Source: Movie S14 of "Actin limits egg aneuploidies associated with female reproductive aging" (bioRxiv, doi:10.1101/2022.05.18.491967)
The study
The authors ask how F-actin and microtubule dynamics bear on sister chromatid association in mouse eggs when cohesion is reduced, as happens with age. Rec8 is part of the cohesin complex that links sister chromatids. They degrade it with TRIM-Away: eggs expressing the ubiquitin ligase TRIM21 are injected with Rec8 antiserum, diluted here to degrade Rec8 only partially.

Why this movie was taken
It is the solvent (DMSO) control for eggs treated with Cytochalasin D (disrupts F-actin), SiR-Tubulin (stabilises microtubules) or both. One live, metaphase II-arrested egg from a young mouse is filmed. Chromosomes are labelled with H2B-mRFP (magenta); the caption does not explain the grey signal. Single panel, confocal time lapse from stacks of about 40 µm, one frame every 5 min, clock 0 to 180 min. Scale bar 10 µm.

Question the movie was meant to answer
How are the chromosomes arranged, and does this change over three hours, in a solvent-treated egg with partially degraded Rec8?

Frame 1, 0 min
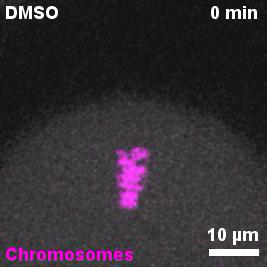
This mouse egg is arrested at metaphase II, held there by cytostatic factor activity that keeps the anaphase-promoting complex off until fertilisation. In such eggs, each chromosome is a pair of sister chromatids joined mainly at the centromere by Rec8-cohesin. Microtubules from opposite spindle poles pull the sisters apart, cohesin resists, and that balanced tension keeps the pairs on the spindle equator. F-actin also permeates the spindle. Partial Rec8 degradation by TRIM-Away should weaken the link, imitating age-related cohesion loss; this solvent control shows what happens when both cytoskeletal systems are left undrugged.

At the start, the H2B-mRFP-labelled chromosomes are still gathered in one plate, about 12 µm long and mostly 4–6 µm across, so enough cohesion probably remains to hold most sisters together. The plate is not perfectly tight: at its end nearest the egg surface the chromosomes splay into two lobes, and others project from its side. These could be loosely aligned pairs or early sister separation; merged chromosomes in this view cannot decide. The plate points toward the cortex, so the unlabelled spindle probably lies parallel to the surface, as is usual in mouse eggs. The diffuse grey signal marks the cytoplasm but shows no spindle.

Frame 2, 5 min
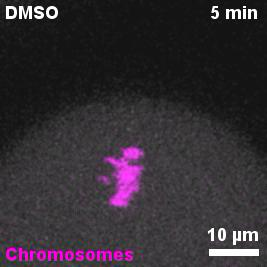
One or a few chromosomes are now leaving the equator, as expected if weakened cohesin is starting to lose to spindle pulling. A small, faint H2B-mRFP body sits just clear of one face of the plate, centred about 2 µm from it with a gap of under 1 µm, and a thin arm near the cortical end reaches a similar distance toward the same presumed pole. The body's small size would suit a single chromatid whose kinetochore microtubules no longer pull against a joined sister. No matching partner is visible on the opposite face, so a whole chromosome that lost its balanced attachment is equally possible, as is a slight rotation or focus shift exposing material hidden before.

Most chromosomes remain together, which argues against anaphase, when all sisters would separate almost at once. The plate is still loosening: the chromosomes nearest the cortex are almost detached from the rest, and the deep end has bent toward the side of the escaped body.

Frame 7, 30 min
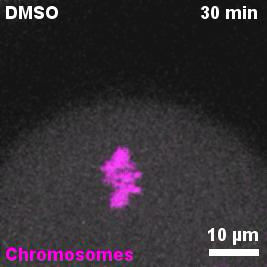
Spindle pulling is spreading the chromosomes toward both presumed poles while most stay near the equator. The small body first moved about 2 µm farther poleward in five minutes, supporting real movement over a focus shift, but by 15 min it was no longer visible. It may have returned to the plate, as a chromosome correcting its attachment could, or left the imaged plane, so its identity stays open. The cortical chromosomes rejoined their neighbours at the same time, so their apparent detachment was temporary.

Since then the plate has widened to about 8 µm without lengthening. Its cortical half bulges toward one pole and its deep half sends arms toward the other, with narrow gaps between. Weakened cohesion letting some sisters stretch or part would produce such two-sided spreading, but the offset sides could also reflect unpaired misalignment or a twisted plate. The slow, uneven loosening still argues against anaphase.

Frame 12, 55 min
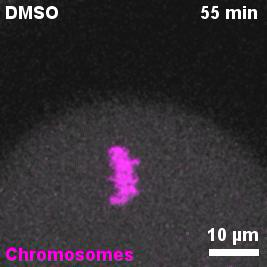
A chromosome body has broken away from the metaphase plate while the remaining chromosomes drew closer together. From the cortical half, a small H2B-mRFP-labelled body stretched out of one face at 40 min, was fully clear by 45 min, and by 50 min lay about 6 µm beyond that face, or 9–10 µm from the plate's midline, having moved poleward at roughly 0.4–0.6 µm/min. That sustained motion, and its elongation along the presumed spindle axis, suggest a kinetochore being hauled by microtubules. Its small size fits a prematurely separated chromatid, but a whole chromosome attached to one pole remains possible; no freed partner is visible. At 55 min it is gone. It either returned to the plate at more than 1 µm/min, about twice its outward speed, or left the displayed depth; its path was not recorded.

The plate has meanwhile narrowed to about 5 µm plus a projecting arm, at unchanged length, and its internal gaps have closed. Much of the earlier widening was therefore reversible, from misalignment, elastic stretch or plate rotation, rather than progressive sister separation. Most chromosomes still hold at the equator, so anaphase remains unlikely.

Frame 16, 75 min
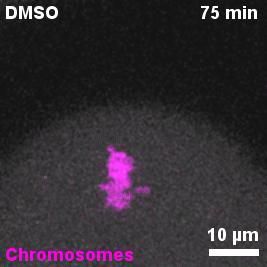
A pair of sister chromatids has probably lost its cohesion and come apart, the strongest sign so far of premature separation. At 65 min a thin arm reached poleward from the deep half of the plate. By 70 min two similar slender bodies lay clear of opposite faces at the same level, each about 6 µm from the plate's midline. Their matched size and symmetry are what the earlier escapes lacked. Their rod shape along the presumed spindle axis also suits mouse telocentric chromatids, hauled centromere first with the arm trailing. Two unrelated chromosomes remain possible, since kinetochores are unlabelled.

The movement was not one-way. By 75 min one body sits about 1.5 µm nearer the plate, and its presumed partner has probably fallen back to form the arm now touching the opposite face. Freed chromatids may be switching or mixing microtubule attachments, or being pushed from the poles. Most chromosomes remain at the equator, so this is local cohesion failure rather than anaphase.

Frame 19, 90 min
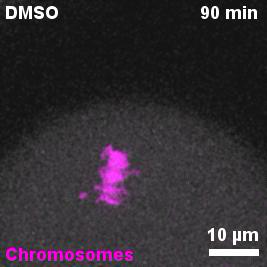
Individual chromosomes, or separated chromatids, keep moving between the plate and the poles. The body left free at 75 min touched the plate by 80 min and had merged with it by 85 min, so both members of the presumed separated pair went back. My earlier reading of a lost sister link should therefore be held more loosely: freed chromatids with mixed attachments could return, but so could two whole chromosomes correcting theirs.

On the opposite face, a stub near the deep end became a detached body by 85 min and now lies about 5–6 µm from the plate's midline. Its leading end slowed from about 0.4 to 0.2 µm/min, perhaps as it neared a position where poleward pulling is balanced. A thin arm now reaches toward the other pole, but it sits some 4–5 µm nearer the cortex, so it is not an obvious partner.

The plate stays about 12 µm long, with its deep half looser and ragged. Most chromosomes still hold at the equator, so escapes remain sporadic rather than anaphase-like.

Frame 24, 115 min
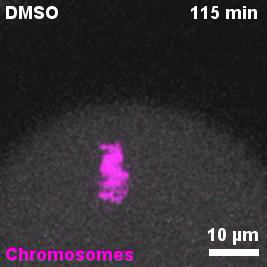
The spindle keeps casting out chromosomes, or separated chromatids, and recapturing them, with no lasting loss of the plate so far. The deep-end body was no longer separate by 95 min and had probably rejoined an arm there, which weakens my suggestion that it had settled at a balanced position.

At 95–100 min, the deep half sent arms out of both faces at one level, with one tip reaching about 7 µm from the midline. Such opposed stretching would suit sisters being pulled apart across weakened Rec8-cohesin, though two unrelated chromosomes would look similar. A separate rod appeared toward the opposite pole at 100 min and was gone by 105 min, by quick recapture or by crossing the displayed depth.

The cortical end loosened too. A chromosome there swung out as an arm about 2 µm beyond the plate's tip at 95–100 min, then folded down against one corner by 115 min, so it was displaced without being freed.

The longest deep arm shortened by about 3 µm in five minutes, and by 110 min the remaining outlier had merged. Elastic recoil of still-linked sisters or changed kinetochore attachments could explain this. The plate is now 5–6 µm wide, still 12 µm long and looser at its deep end, so arrest probably holds.

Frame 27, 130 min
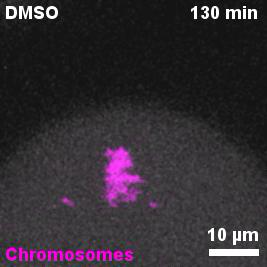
A pair of sister chromatids has probably come apart at the deep end of the plate, better supported here than at 70–75 min. At 120 min, the deepest chromosomes stretched out of both faces at one level, each tip reaching 4–5 µm from the midline. By 125 min a small body was free about 8 µm from the midline on one side, while a long arm reached toward the opposite pole. That arm's outer part is now a separate rod about 10 µm out, so the two bodies lie about 17 µm apart.

Movement of nearly 1 µm/min suggests kinetochores hauled by microtubules once weakened Rec8-cohesin yielded, though two unrelated whole chromosomes remain possible. The first body has since ended up nearly 2 µm closer to the midline, about half of this because the plate itself shifted toward it, so this still isn't one-way travel.

Another arm nearer the middle of the plate is lengthening, perhaps the next chromosome under strain. Most chromosomes still hold in a 12 µm plate, so cohesion appears to be failing piecemeal, without anaphase.

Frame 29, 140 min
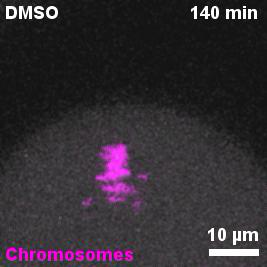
Chromosome separation is spreading along the plate, while chromosomes already pulled out drift back. The arm under strain near the middle of the plate gave rise to a free body about 8 µm from the midline by 135 min, then slipped back to about 5 µm. By 140 min an arm projects about 2 µm from the opposite face at that level, its tip 4 µm from the midline, a candidate sister, though it could belong to an unrelated chromosome.

The two deep bodies returned together, from about 17 to 10 µm apart by 135 min, and have held near that spacing since. The one toward the opposite pole also turned nearly parallel to the plate, suggesting its poleward pull had slackened or its kinetochore was changing attachments. Recoil across an intact sister link is unlikely at such distances.

The deep half has broken into bands lying along the presumed spindle axis, with a gap beneath the compact cortical half. Chromosomes there are probably stretched between the poles, but most still hold the equator, so anaphase remains unlikely.

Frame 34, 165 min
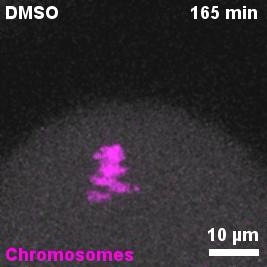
Chromosomes, or separated chromatids, continue to shuttle, and the deep half of the plate is becoming a set of staggered groups. By 145 min the two deep bodies had moved apart again, from about 10 to 14 µm, so freed material still feels poleward pulling. The arm opposite the mid-plate escapee probably gave rise to a body about 5 µm from the midline, while the escapee itself was no longer separate.

At 150 min three bodies were still free, one about 8 µm out; all were gone by 155 min. The nearest was replaced by a small knob on the plate face at its level, so it probably rejoined. Recapture of the farthest would need about 1 µm/min, which this spindle can manage, but spindle rotation or a depth change could also have hidden it, and some earlier returns.

A smaller body then appeared about 6 µm out and now nearly touches a lengthening arm. The deepest chromosomes form a band offset 2–3 µm toward the other pole. The cortical half remains compact apart from a short arm on one face, so failure still looks local, with no anaphase.

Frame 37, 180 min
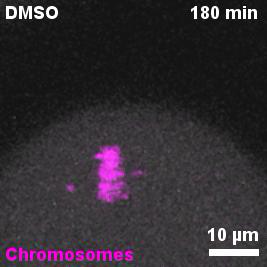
The spindle has drawn most chromosomes back into one plate while still holding a few outliers. By 170 min the deepest band, previously offset toward one pole, had recentred. A compact body appeared at its level about 7 µm out on the same side, perhaps a chromatid released as linked chromosomes recoiled. The small opposite body probably merged with its shortening arm. A rod near mid-plate briefly touched the plate at 175 min, then separated again to about 5.5 µm, while the compact body reached nearly 8 µm. These outliers lie about 3 µm apart along the plate's length, so they are not obvious sisters.

The deep half's staggering was therefore reversible, and my claim at 140 min that separation was spreading along the plate was too strong. After three hours the plate is still 11–12 µm long, so metaphase arrest holds. Undrugged spindle dynamics repeatedly displace individual chromosomes or chromatids, consistent with weakened Rec8-cohesin, but unlabelled kinetochores prevent counting true sister separations.

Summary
This mouse egg stayed at metaphase II, where microtubules pull sister chromatids toward opposite poles and Rec8-cohesin resists. With Rec8 partly degraded, single chromosomes or chromatids kept leaving the equator, but the plate never split as in anaphase. The plate was loose at 0 min and widened by 30 min. By 50 min one body lay about 6 µm beyond the plate, and the remaining chromosomes drew closer by 55 min. At 70 min two matched bodies lay on opposite faces, then came back by 85 min. The strongest candidate sister separation followed at 120–130 min, when opposed arms at the deep end became bodies 17 µm apart. By 140 min three bodies were free and the deep half had broken into bands. This disorder partly reversed: at 180 min two outliers lay 5.5–8 µm from the midline of a plate still 11–12 µm long. Weakened cohesion probably let some sisters part while most chromosomes stayed balanced. A few early separations are also what other eggs with acutely reduced REC8 show, up to four single chromatids within 1.5 hours (PMC12618256).

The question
The movie answers this partly. The arrangement is clear: most chromosomes hold one equatorial plate (0, 55 and 180 min), with a few outliers that vary in number. It does change, by reversible excursions that become more frequent. Detached bodies are present in 4 of 12 frames before 60 min, 5 of 12 from 60 to 115 min and 10 of 13 from 120 min, peaking at three together at 140–150 min. The ragged deep half at 140 min had largely regrouped by 180 min, so more escapes did not mean loss of the plate. The movie cannot show how many sisters separated, because kinetochores are unlabelled and some disappearances may be rotation or depth changes. One solvent-treated egg also cannot show the effect of drugs, or of Rec8 loss itself.

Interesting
Displaced chromosomes often move back, sometimes in opposed pairs (70–85 and 130–135 min). In another partially Rec8-depleted egg from the same study (Movie S6), opposed rods also leave the plate and realign. Freed chromatids may switch or mix attachments, or be pushed from the poles. I am fairly sure of the excursions, less of the cause. Tracking labelled centromeres in 3D, with and without Aurora kinase inhibition, would test it.

After about 75 min, most escapes come from the middle and deep half of the plate, while the cortical half stays compact apart from one arm swinging at its tip (95–115 min). The deep half's H2B-mRFP signal also falls from equal to the cortical half's at 0 min to about three-quarters of it from 75 min on, as looser packing would produce. Spindle forces or actin might differ with distance from the cortex. Confidence is low to moderate, since a tilting plate could do this. Mapping escapes in many eggs with spindle and actin labels would help.

The plate shifts about 4 µm toward one presumed pole by 180 min, with a partial return around 130 min, while its cortical end comes only 1–2 µm nearer the egg surface. The egg outline moves sideways by under 1 µm, so whole-egg drift does not explain it. The spindle may be sliding beneath the cortex, perhaps through actin-driven flow, but egg rotation is possible. Confidence is low to moderate. Tracking cortical landmarks and spindle poles, then inhibiting Arp2/3, could separate these.

